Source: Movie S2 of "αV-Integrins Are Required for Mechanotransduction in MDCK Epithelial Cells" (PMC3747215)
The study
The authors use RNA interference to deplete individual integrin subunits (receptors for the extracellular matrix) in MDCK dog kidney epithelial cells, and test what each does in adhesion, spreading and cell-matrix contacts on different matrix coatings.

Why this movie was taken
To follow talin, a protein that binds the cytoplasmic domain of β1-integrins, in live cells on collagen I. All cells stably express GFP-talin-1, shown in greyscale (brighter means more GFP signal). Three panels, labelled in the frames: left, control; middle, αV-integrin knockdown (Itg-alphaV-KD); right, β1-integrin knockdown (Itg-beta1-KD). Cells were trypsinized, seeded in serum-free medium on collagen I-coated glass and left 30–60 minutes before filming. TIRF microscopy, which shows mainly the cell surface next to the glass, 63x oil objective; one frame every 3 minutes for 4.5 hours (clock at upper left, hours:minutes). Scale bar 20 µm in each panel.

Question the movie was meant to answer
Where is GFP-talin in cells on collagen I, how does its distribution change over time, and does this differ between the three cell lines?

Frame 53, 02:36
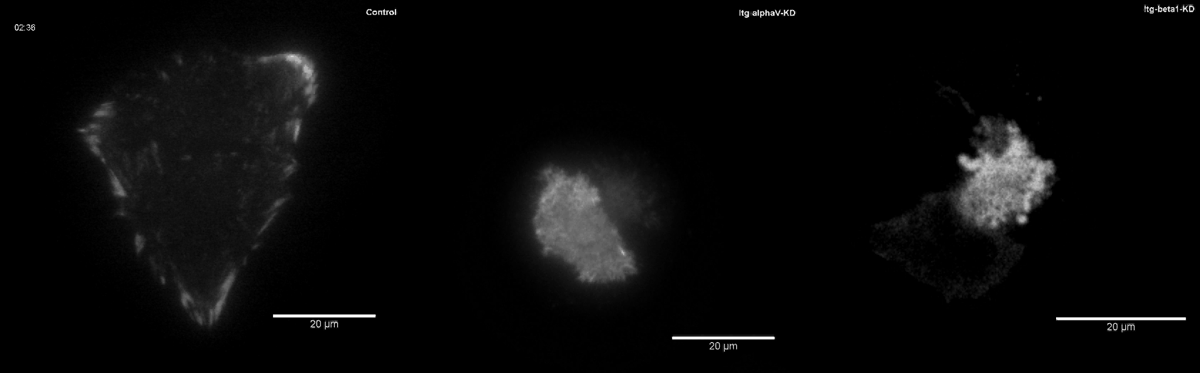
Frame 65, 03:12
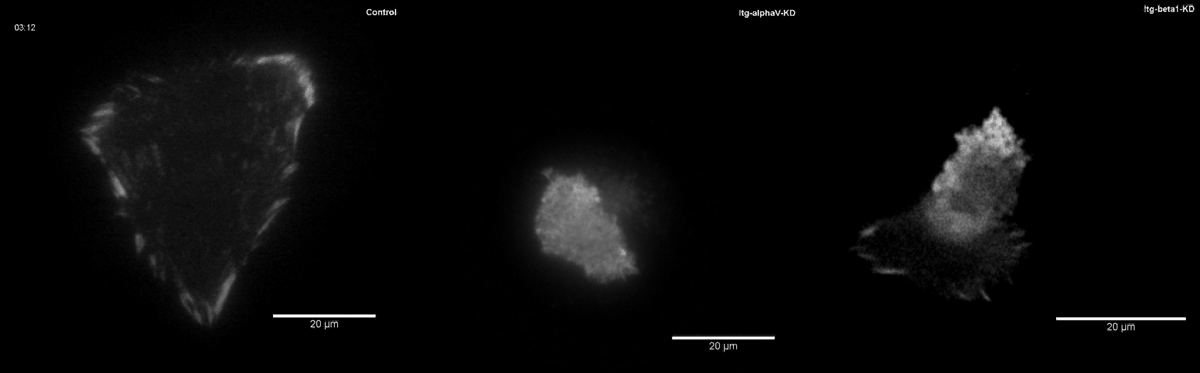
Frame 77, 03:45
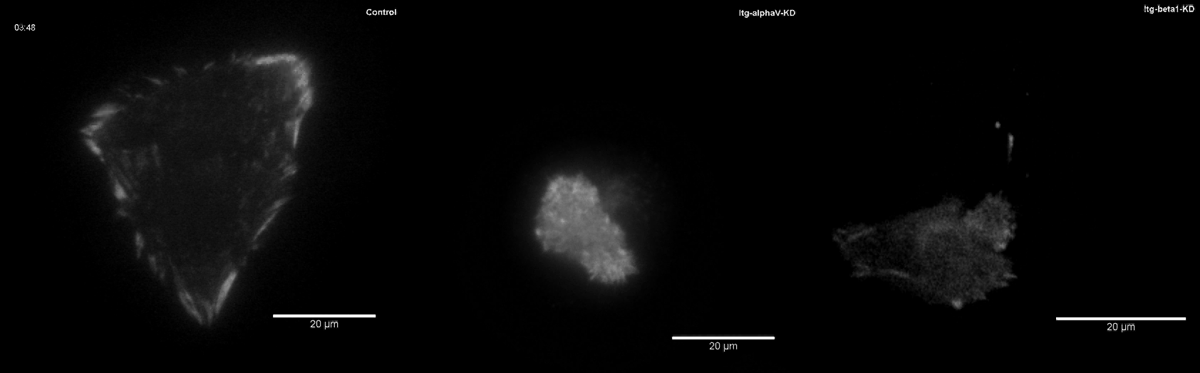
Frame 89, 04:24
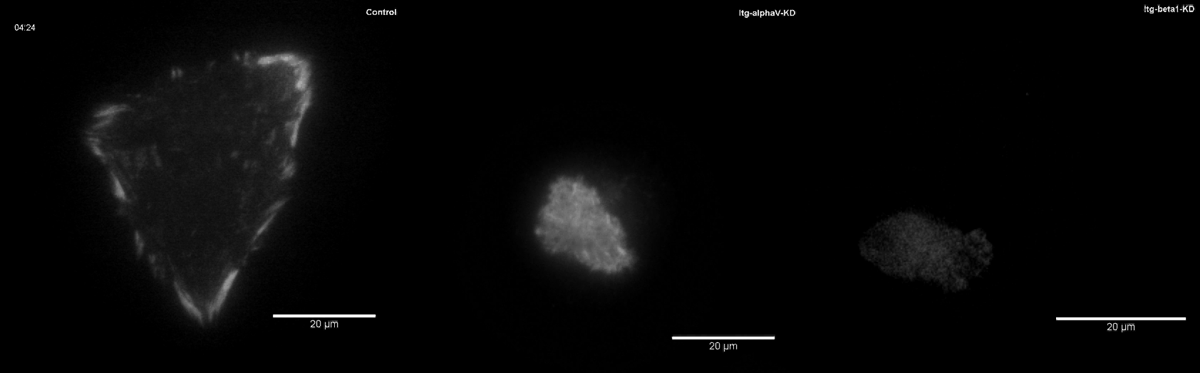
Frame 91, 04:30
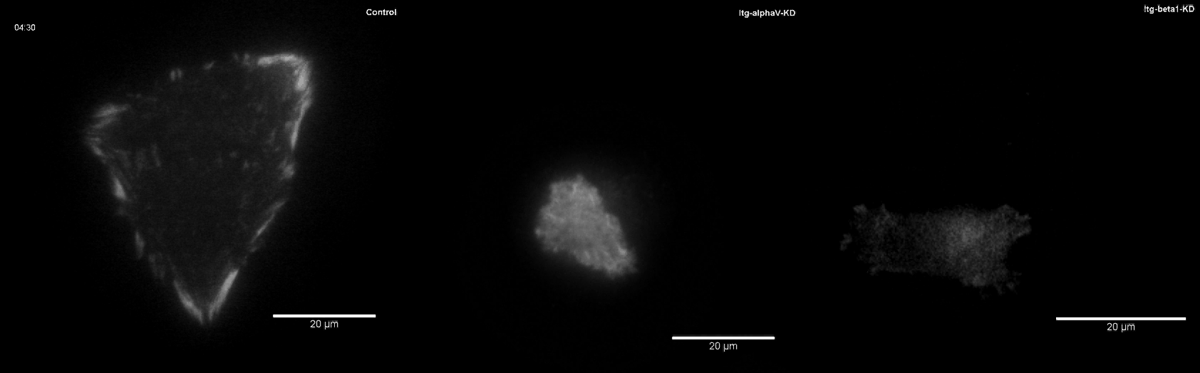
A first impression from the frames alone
A ring and then a bright spot appear in the dim cell after its neighbour vanishes: overriding, or early cell-in-cell entry?. Seen: the brightest cell loses almost all of its footprint around frame 77 and diffuse signal beneath the dim cell rises. A round ring appears there at frame 83 and a compact bright spot with a lobe at frame 85; both are weaker by frames 88–89, and off-centre brightening returns at frame 91. The upper cells had earlier shown rounded, bleb-like bulges (frame 53). Established: in epithelial cells, loss of matrix attachment together with Rho-driven contractility can promote entosis, in which one cell pushes into a cadherin-linked neighbour. Inference: the lifted cell may be lying on the dim cell, pressing its ventral membrane down, or beginning to invade it. Overriding is the simpler reading. The movie cannot show engulfment because TIRF sees only the ventral layer.

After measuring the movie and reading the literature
A detaching cell may ride over its neighbour
In one event, as brightly labelled, poorly attached kidney cells lose their hold on the glass, a blurred ring and then a bright spot are seen over a dim neighbour; this most likely shows a cell body lying on top of the neighbour, but the movie has no depth information to prove it, and nothing shows one cell entering the other.

Depth cannot be tested here: there is one colour, no z-stack and one event. What follows about 'on top' is therefore inference.

Three β1-integrin-depleted cells share the right-hand panel: two bright upper cells and a dim lower one. Near frame 77 most of the bright footprint vanishes; the cluster's signal falls from 738k at frame 75 to 318k at 78, leaving a tail. A ring is clear over the dim cell at frame 83 and a compact spot at frame 85, seven times brighter than the left part of the cell. The spot has nearly gone by 89-90, with weaker brightening at 91. The described images are real.

The order needs correcting. A bright ridge travels from the upper cells onto the dim cell during frames 60-68 and then lies in the same place in 14 of 18 frames from 67 to 84; none of six earlier sampled frames has it there. So the ring precedes the neighbour's disappearance. During frames 60-65 the bright edge is also about twice as wide on the dim-cell side. A thin neck joins the tail to the mass over the dim cell until frame 84; the spot appears as the neck and right lamella are lost and the cell recoils.

Overriding, with out-of-plane light from a cell lying partly on the dim one, is the best reading, at about 60%. Which upper cell is involved cannot be said. Several results count against it. After frame 67 the ridge stays fixed on the dim cell, as its own nucleus would. The ridge is missing in four frames. Ring and spot are absent at 89-90, when a passenger should remain unless it moved or left. Edge width at 50-54 and image texture gave no support.

The chief rival, about 30%, is the dim cell's own nucleus and perinuclear cytoplasm. At least five single β1-deficient cells in one frame of Movie S1 show a dark disc with a bright rim, so a ring needs no second cell. A mixture is possible. The one lone β1-deficient cell in Movie S3 shows no such spot, and the one αV-deficient pair shows haze without a ring.

Entry into the neighbour has no positive sign and is put at 4%: no vacuole or crescent nucleus is seen, and the spot lasts about ten minutes, whereas published stages last hours.

The source plots only adhesion lifetime, number and size from this experiment; Figures 1-5 and the passages read do not report the event. Poor attachment of β1-deficient cells, which it does report, is a sufficient but untested cause. Interest is low.

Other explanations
1. The dim cell's own nucleus and perinuclear cytoplasm, seen as it contracts or thickens: about 30%. For: at least five single β1-KD cells in S1 frame 100 have such a dark disc and rim (spinning disk, vinculin); the ridge stays fixed on the dim cell after 67; the spot coincides with recoil and moves with the dim cell. Against: the ridge is first seen travelling in from the upper cells (60-68); 0 of 6 pre-overlap frames show it; no ring in the most compact footprints, 89-90. A mixture with overriding is possible.
2. Early entosis: about 4%. For: matrix detachment is a known trigger; MDCK cells express E-cadherin (Fig 1E, a check, shown for control and αV-KD, not β1-KD); bleb-like bulges at 53. Against: 0 vacuoles or crescent-shaped host nuclei seen; spot gone within about 10 min; published stages last about 1, 7, 3, 3 and >24 h. The movie ends too early to exclude a beginning.
3. Bright cells lost, late brightening unrelated: about 4%. For: total falls to 168k by frame 90. Against: neck and haze at 77-84.
4. Focus or exposure artefact: about 2%. Tail and lamella are sharp while the ring is diffuse at 81-84. The other panels are separate recordings and cannot rule it out.

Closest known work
Nearest opened: PMC3747215 (source, passages and Figs 1-5): same cells; poor adhesion and motility of β1-KD cells on collagen. Left as new: only this one detachment beside a neighbour, possibly with overriding. PMC5505699 (opened, passages): cell-in-cell formation among adherent epithelial cells after mitotic de-adhesion; shared theme of de-adhesion beside an adherent host, but entry is demonstrated there by confocal imaging and is not here. PMC5624876 (opened, passages): entosis stages in substrate-dependent A431 and MCF7 cells, with vacuole, crescent nucleus and hours-long stages; none visible here. PMC12524069: abstract only. Five searches on overriding, overlap or piling of epithelial cells found no direct match, in titles and abstracts only.

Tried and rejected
Radial profiles about an automatic ring centre: unstable, not used. Texture CV as a depth test: footprint 0.05-0.10, ring and spot 0.05-0.08, uninformative. Edge width: no clear difference at 50-54, only at 60-65. Peak/median contrast: ring not distinctive against the lone S3 cell, spot is. Dim-cell totals before overlap (25-56k) come from partial masks and are not compared. Ridge tracking: supports arrival from the upper cells, but the later fixed position does not discriminate.

